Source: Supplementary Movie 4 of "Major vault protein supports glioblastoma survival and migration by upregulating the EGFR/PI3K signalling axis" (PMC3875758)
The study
The authors raise or lower MVP, the main protein of the large particles called vaults, in human glioblastoma cells. They test what this does to cell behaviour and to growth factor signalling, including signalling by EGF (epidermal growth factor) and its receptor.

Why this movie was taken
It belongs to a pair following vaults in living glioblastoma cells in relation to EGF and serum starvation. Green is EGFP-MVP, MVP fused to a green fluorescent protein, and reports where the tagged protein is. It is a single panel, widefield FITC channel, 20x objective, 300 ms exposure. The printed clock runs from 0 to 2 h 52 min over rounds 1 to 87 (of 539), about 2 min apart. Scale bar 10 µm. The cell line, whether these cells were starved, and whether or when EGF was added are not stated for this file.

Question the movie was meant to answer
Where in the cell is EGFP-MVP, and does its distribution change over time under the EGF and serum conditions used?

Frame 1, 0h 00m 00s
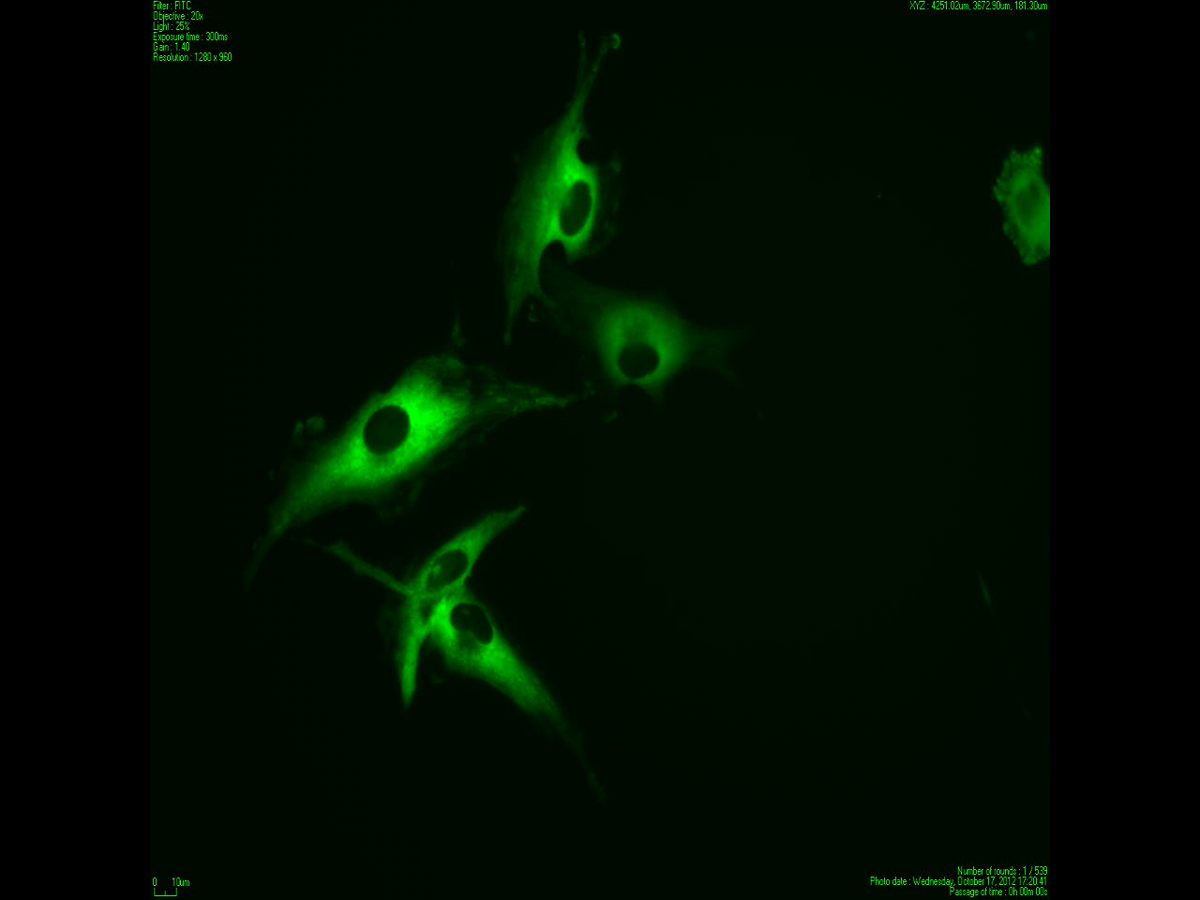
These human glioblastoma cells carry EGFP-tagged MVP, the protein that builds the shell of the vault. From other work, 78 MVP copies form each barrel, about 40 by 70 nm, which also holds vPARP, TEP1 and small vault RNAs. Vault function is unsettled, but MVP is reported to bind SHP-2 and ERK downstream of the EGF receptor, so the experiment asks whether tagged MVP relocates as EGF and serum conditions change. Single vaults are far below the resolution here, and the signal cannot separate assembled vaults from free MVP.

At the start, MVP is overwhelmingly cytoplasmic: it fills the cell bodies and thins into their tapering processes, while the nuclei stand out as dark ovals. Exclusion fits particles too large to diffuse through nuclear pores. The stronger perinuclear signal may largely reflect cell thickness in widefield. Two neighbouring cells show small brighter patches within the nuclear outline, which could be nuclear MVP or cytoplasm folded over or indenting the nucleus.

Most cells are spread and elongated, with long processes typical of adherent, motile glioma cells, and a cell at the field edge has a knobbly, perhaps ruffling, margin. Expression differs between cells, so each is best compared with itself. This single frame cannot reveal whether EGF is already acting.

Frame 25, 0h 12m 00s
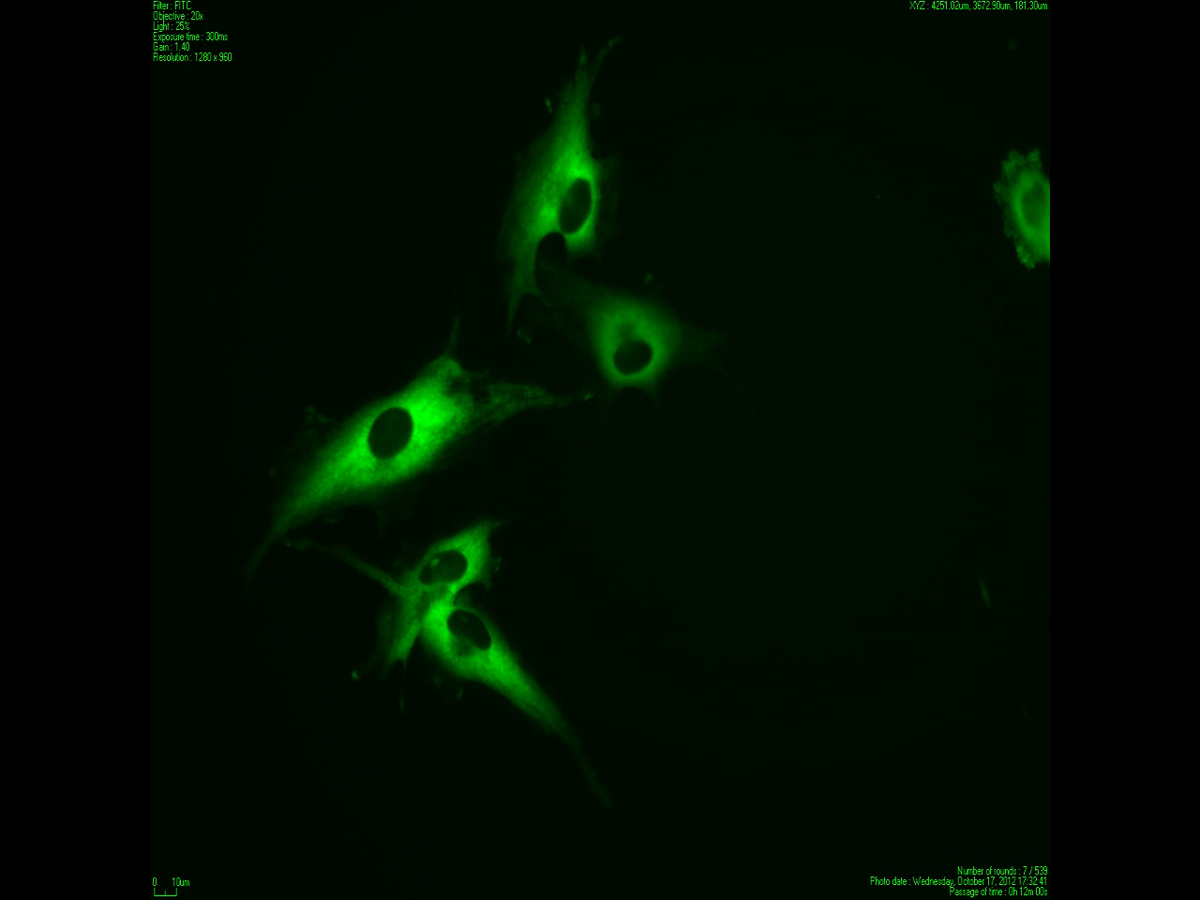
The cells are remodelling their edges within minutes, while EGFP-MVP stays in the cytoplasm and moves with it. The clearest case is the upper cell of the touching pair. By about 4 min it pushes out a small protrusion beside its nucleus, which swells into a ruffle and by 12 min has merged into a broader margin. Meanwhile its pointed arm shortens, and the tapered lower arm at the junction spreads into a lamella as its tip thins to a fine thread, probably a retraction fibre still held at an adhesion. This cell is changing shape, presumably through actin-driven protrusion and myosin-driven retraction, though neither is labelled.

The uppermost cell raises a curled ruffle that is bright at 8 min and shrunken by 12 min, and it fills the notch on its distal side, toward its forked tip. The notch facing the dim cell stays open and both prongs remain, one shorter. Growth factors such as EGF induce ruffling this fast in other cells, but glioma cells also ruffle spontaneously.

No nucleus gains MVP. The patches inside two nuclear outlines persist, so they are not fleeting overlaps, but cytoplasmic indentation remains possible.

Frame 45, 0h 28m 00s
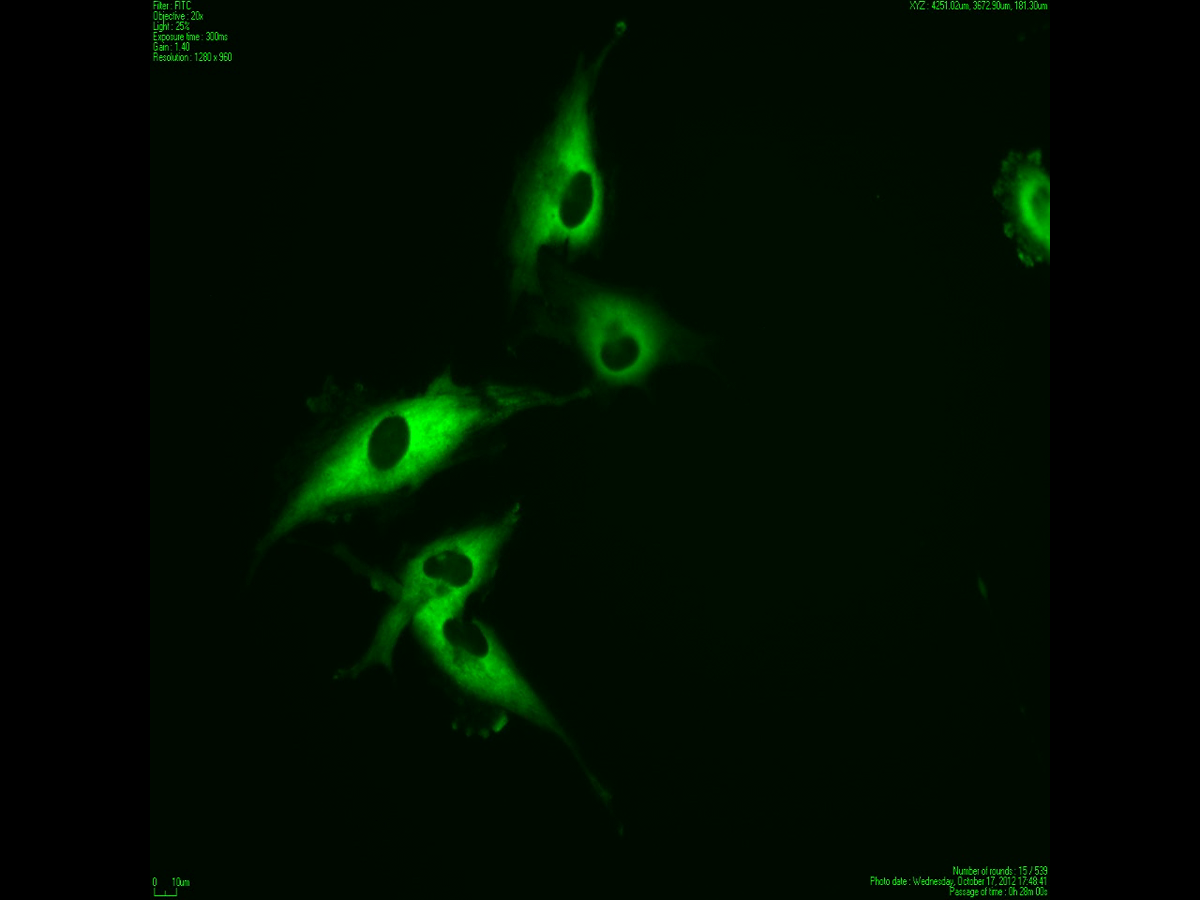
EGFP-MVP now reaches active cell margins, because several cells are throwing up ruffles that carry it. In the lower cell of the pair, a small flank ruffle at about 16 min grows into a bright crescent by 20 min, then breaks into an arc of spots. A dim, probably thin lamella separates it from the cell body. The large cell raises a curled ruffle that is bright at 24 min and faint by 28 min, while the edge cell's marginal lobes brighten.

Ruffles are folded, thickened sheets, so they may simply hold more cytoplasm. Without a volume marker, active MVP recruitment is unproven.

The upper cell of the pair extends one arm with a bright tip as the long process on its other side thins, a redistribution typical of motile cells. Its nucleus now looks kidney-shaped, with the former patch at the notch, favouring cytoplasmic indentation over nuclear MVP.

The uppermost cell closes its remaining notch, next to the dim cell, by pushing a bright flap into it at 20-24 min. The dim cell is already migrating: its nucleus shifts about 5 µm toward its neighbours while its trailing process shortens.

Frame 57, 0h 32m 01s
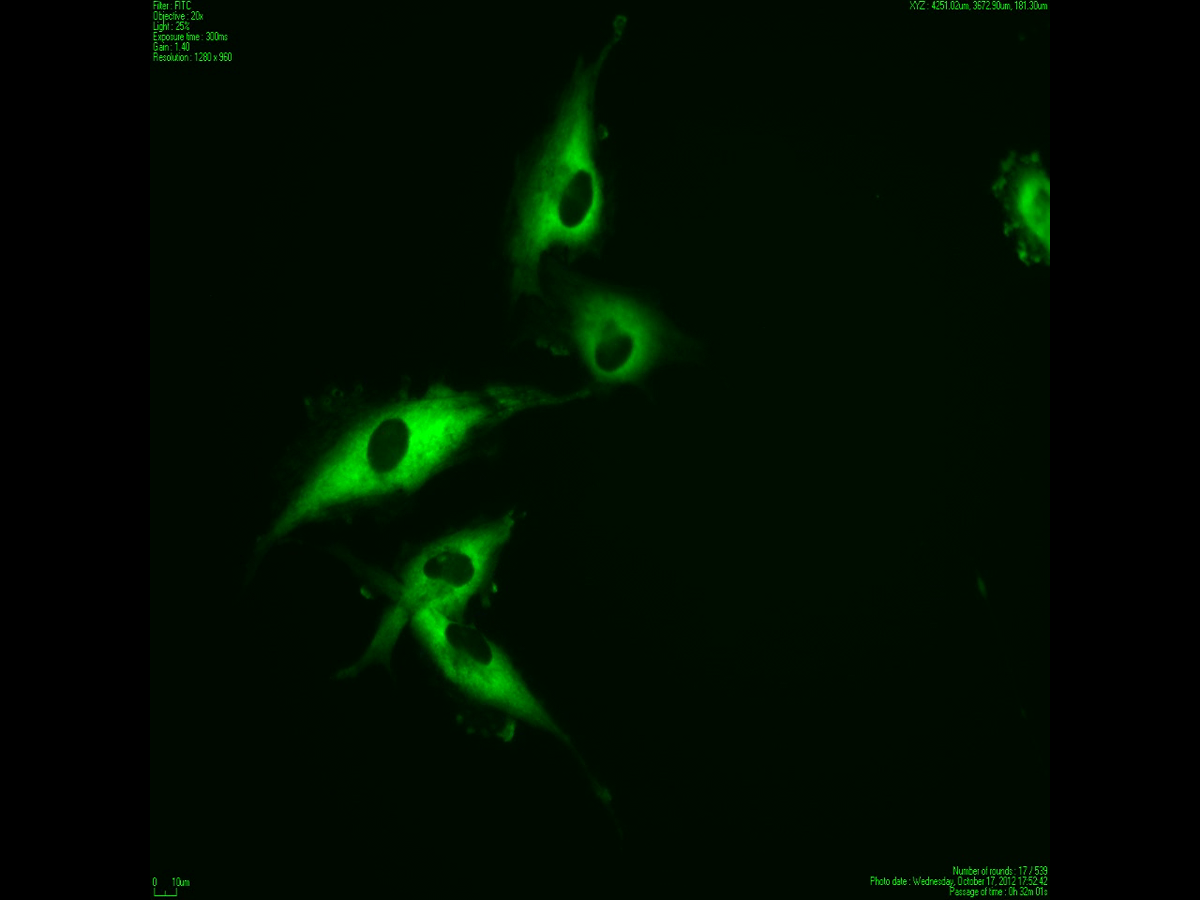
Ruffling is now spreading to new margins in nearly every cell, and EGFP-MVP goes wherever cytoplasm is folded up. Since 28 min, the uppermost cell has raised a small ruffle on its flank, the dim cell below it has formed a cluster of folds on its outer side, and the upper cell of the pair shows bright spots on both flanks. These spots look detached, but are probably the thick crests of lamellae too thin to see. Older ruffles turn over: the lower cell's arc has faded except for one elongated fold, and the large cell's pointed protrusion has flattened into a blunt lobe. Actin assembly and disassembly probably drive this cycle.

Activity in several cells at once would fit a shared stimulus such as EGF, but ruffling had already begun and no addition is documented.

The nuclei remain MVP-poor. The lower cell's nucleus, previously open to the cell edge, is now bordered by a thin cytoplasmic rim, so cytoplasm has shifted around it.

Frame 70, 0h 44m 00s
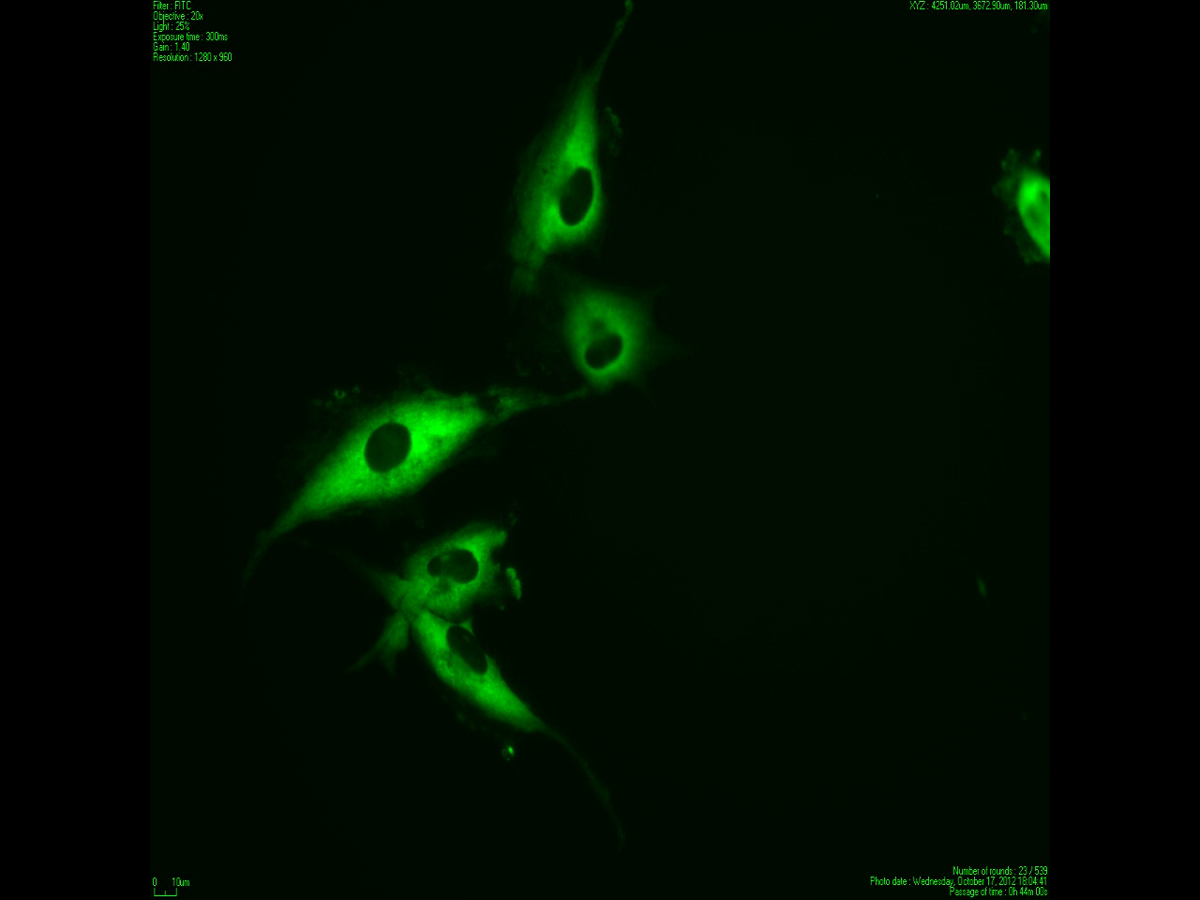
The upper cell of the pair is now advancing its flank while older ruffles elsewhere collapse. The small spot there becomes an elongated crest by 36 min, then moves about 8 µm outward over the whole interval, still separated from the body by a nearly invisible gap. Such lasting, steady advance supports the crest of a thin actin-driven lamella rather than shed debris. Nearby cytoplasm bulges toward it, the pointed arm turns blunt and the opposite process shortens, as if the cell were reorienting.

The dim cell's folds sharpen into bright arcs by 40 min and fade to faint rings by 44 min. Its nucleus keeps travelling at the same pace as before, about 5 µm toward the side bearing those folds, while the process behind it shortens and neighbouring nuclei barely move. This is real migration, probably front protrusion with rear contraction. The lower cell's arc shrinks to a compact spot, and the edge cell's lobes flare at 40 min, then dim below their starting level. Small ring-like folds beside the large cell could be macropinocytic cups, but no uptake is seen.

MVP remains cytoplasmic: margins gain and lose it as they remodel, with no sustained, cell-wide relocation.

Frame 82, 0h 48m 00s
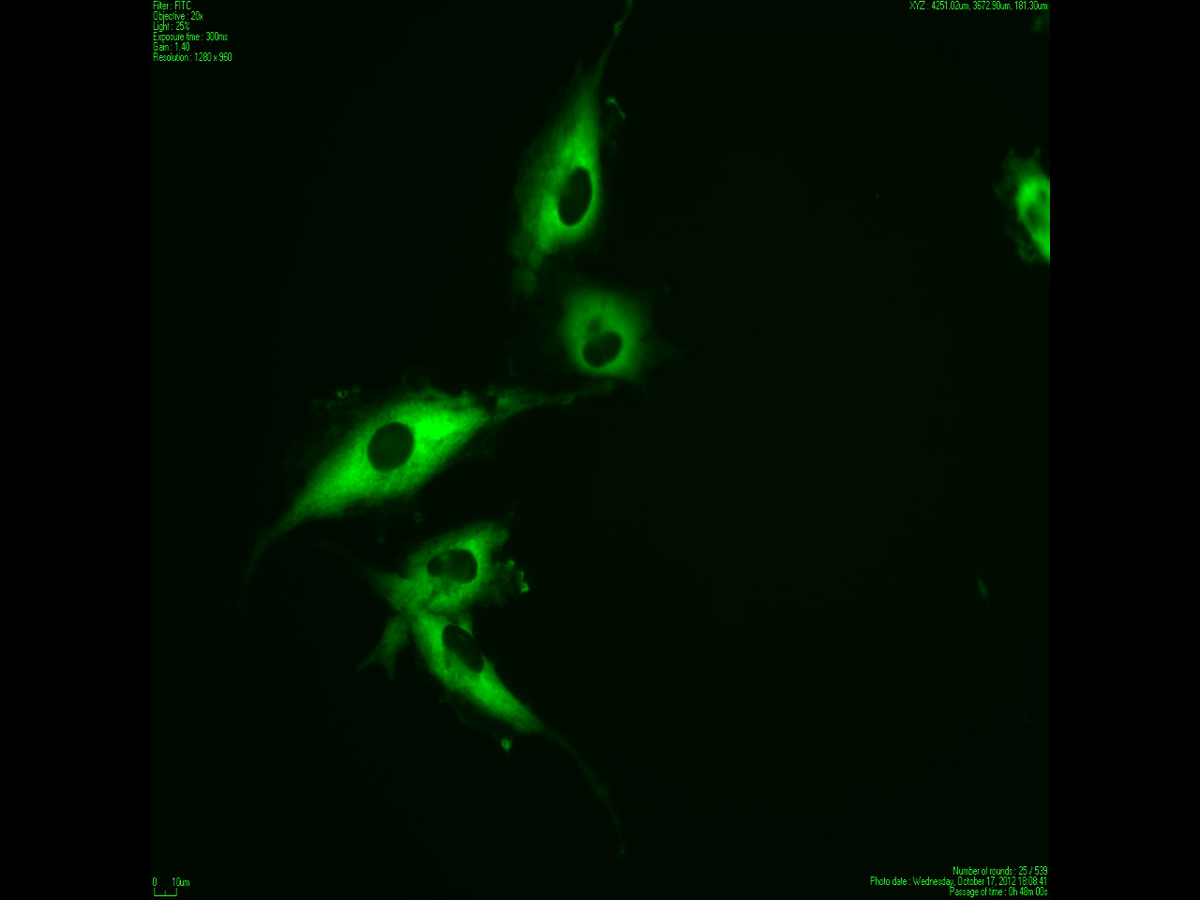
The upper cell of the pair is now folding its advancing lamella into several smaller ruffles. Within 4 min its smooth, MVP-bearing crest has broken into a jagged cluster of spots, and dim cytoplasm shows in the formerly near-empty gap. This bridge strengthens the case that the crest was always attached. Local actin disassembly and renewed protrusion probably drive the breakup.

The uppermost cell's flank ruffle sharpens into a curl nearer its long process, while the edge cell's lobes brighten again, reversing their earlier dimming. The dim cell continues to contract: its lower end withdraws about 4 µm, its nucleus following slightly. The large cell's process now shows past that end, having either extended or been uncovered.

One ring-like fold on the large cell persists, and faint new ones appear on its opposite side, still without visible uptake. The nuclei stay MVP-poor, so remodelling continues to redistribute cytoplasmic MVP only locally.

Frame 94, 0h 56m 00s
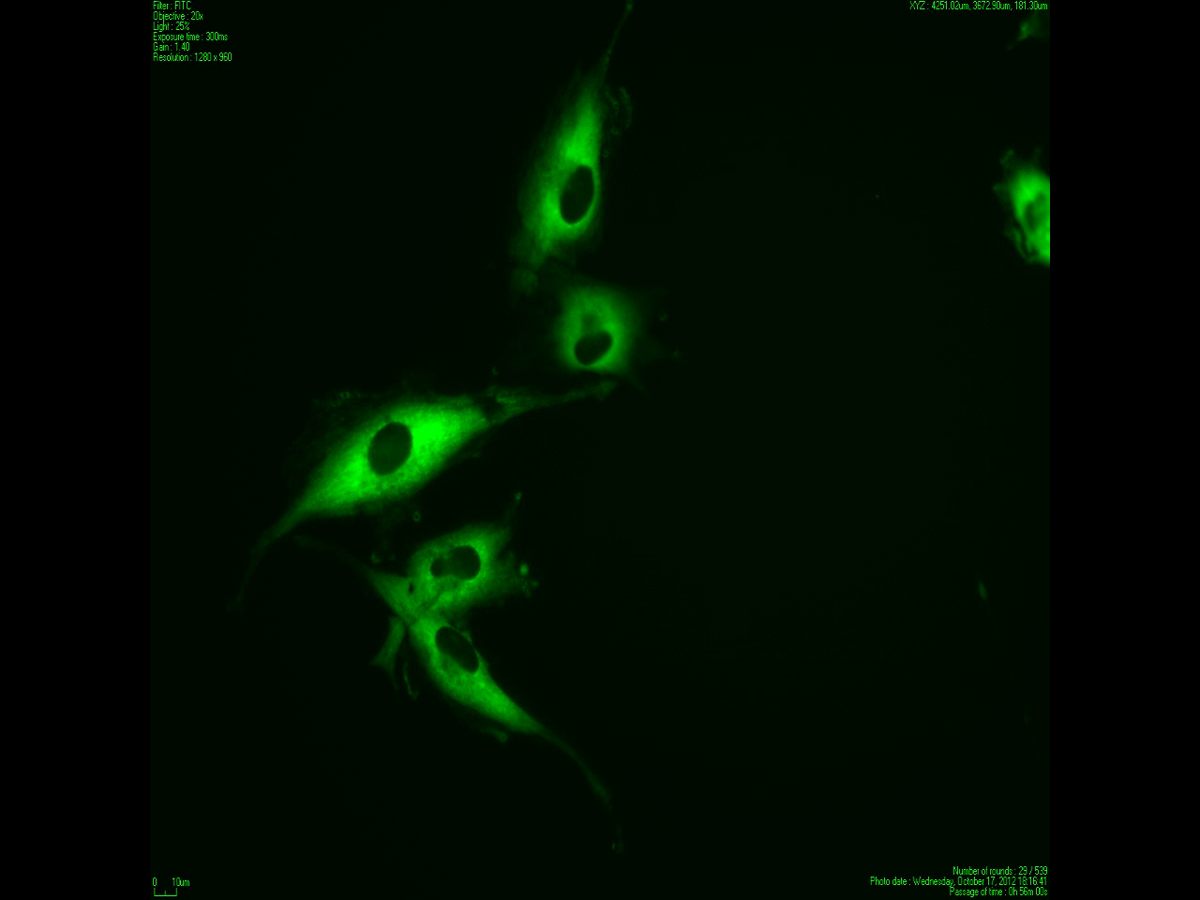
The upper cell of the pair has stopped advancing its flank, and its lamella is turning over in place. By 52 min the jagged, MVP-bearing folds gather into one bright ridge, which by 56 min breaks into a few small rounded spots at about the same distance from the body. The cell also extends a thin spike with a bright tip from its pointed corner. A small dark hole opens near its junction with the lower cell, either an MVP-free vacuole or a gap between cell edges.

Beside the pair's forked process, one prong retracts while a spot lengthens into a curled ruffle. The lower cell's compact spot spreads into a flap against its flank. The dim cell's nucleus and body shift about 4 µm together, leaving faint distal dots, as if contraction were pulling that margin in. The uppermost cell's curl becomes a double fold.

The nuclei remain MVP-poor, so persistent ruffling still produces only local, transient MVP enrichment.

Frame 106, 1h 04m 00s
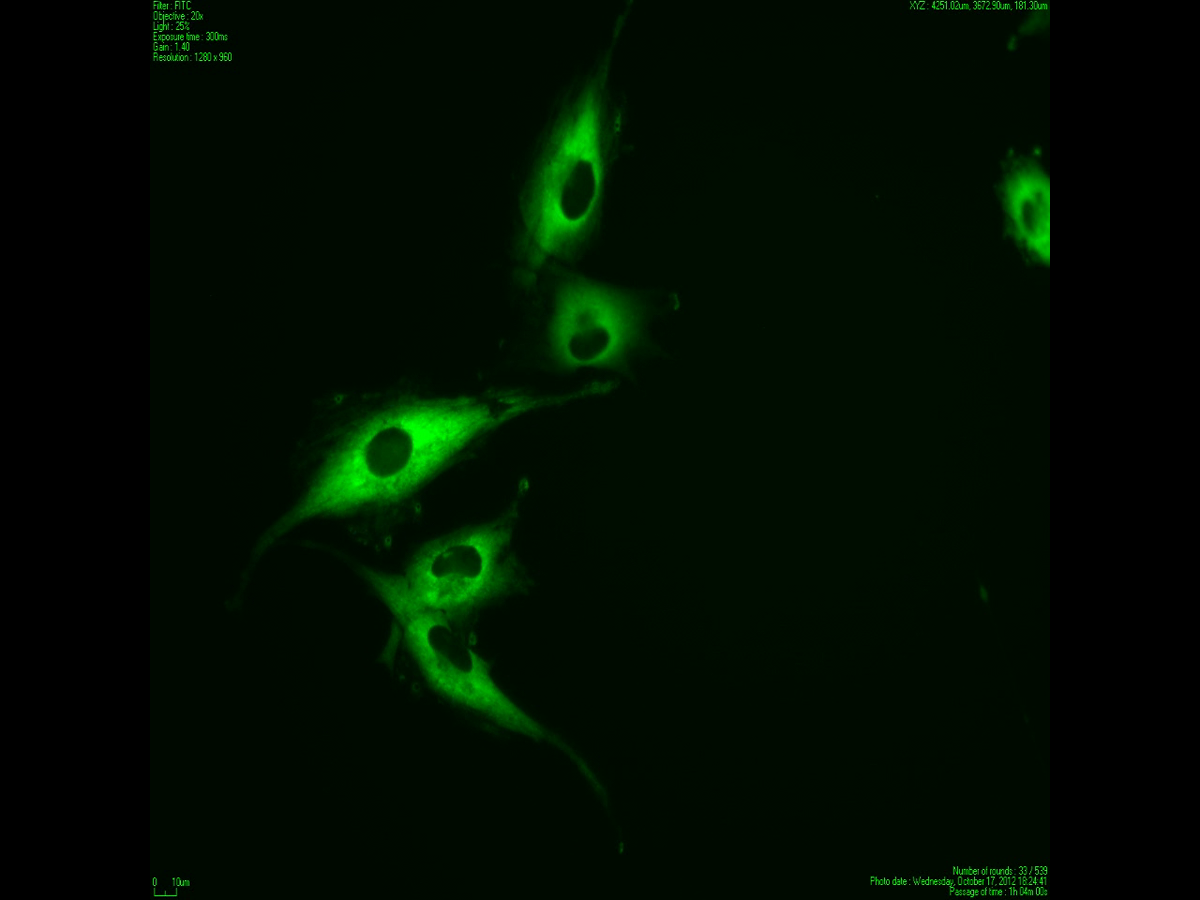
The upper cell of the pair is shifting its protrusive activity from its flank to its pointed corner. By 1 h 00 min its detached-looking flank spots have been replaced by a continuous, MVP-containing flap, which by 1 h 04 min flattens to a faint skirt. This again supports an attached lamella rather than shed debris. Meanwhile the spike advances about 5 µm and its tip becomes ring-like, perhaps a small folded lamella. Its nucleus changes from two-lobed to bean-shaped, as expected if it is deformable and indented by cytoplasm. The junctional hole has closed, still compatible with a vacuole or a gap.

The lower cell loses its curl and flank flap, and the thin rim beside its nucleus opens again as a ring-like fold appears there. Near the large cell, a crescent-shaped ruffle gives way to small rings, suggestive of macropinocytic cups but without visible uptake.

The dim cell raises a new distal crest, so the earlier dots probably marked a surviving lamella, not a margin being pulled in. MVP remains cytoplasmic.

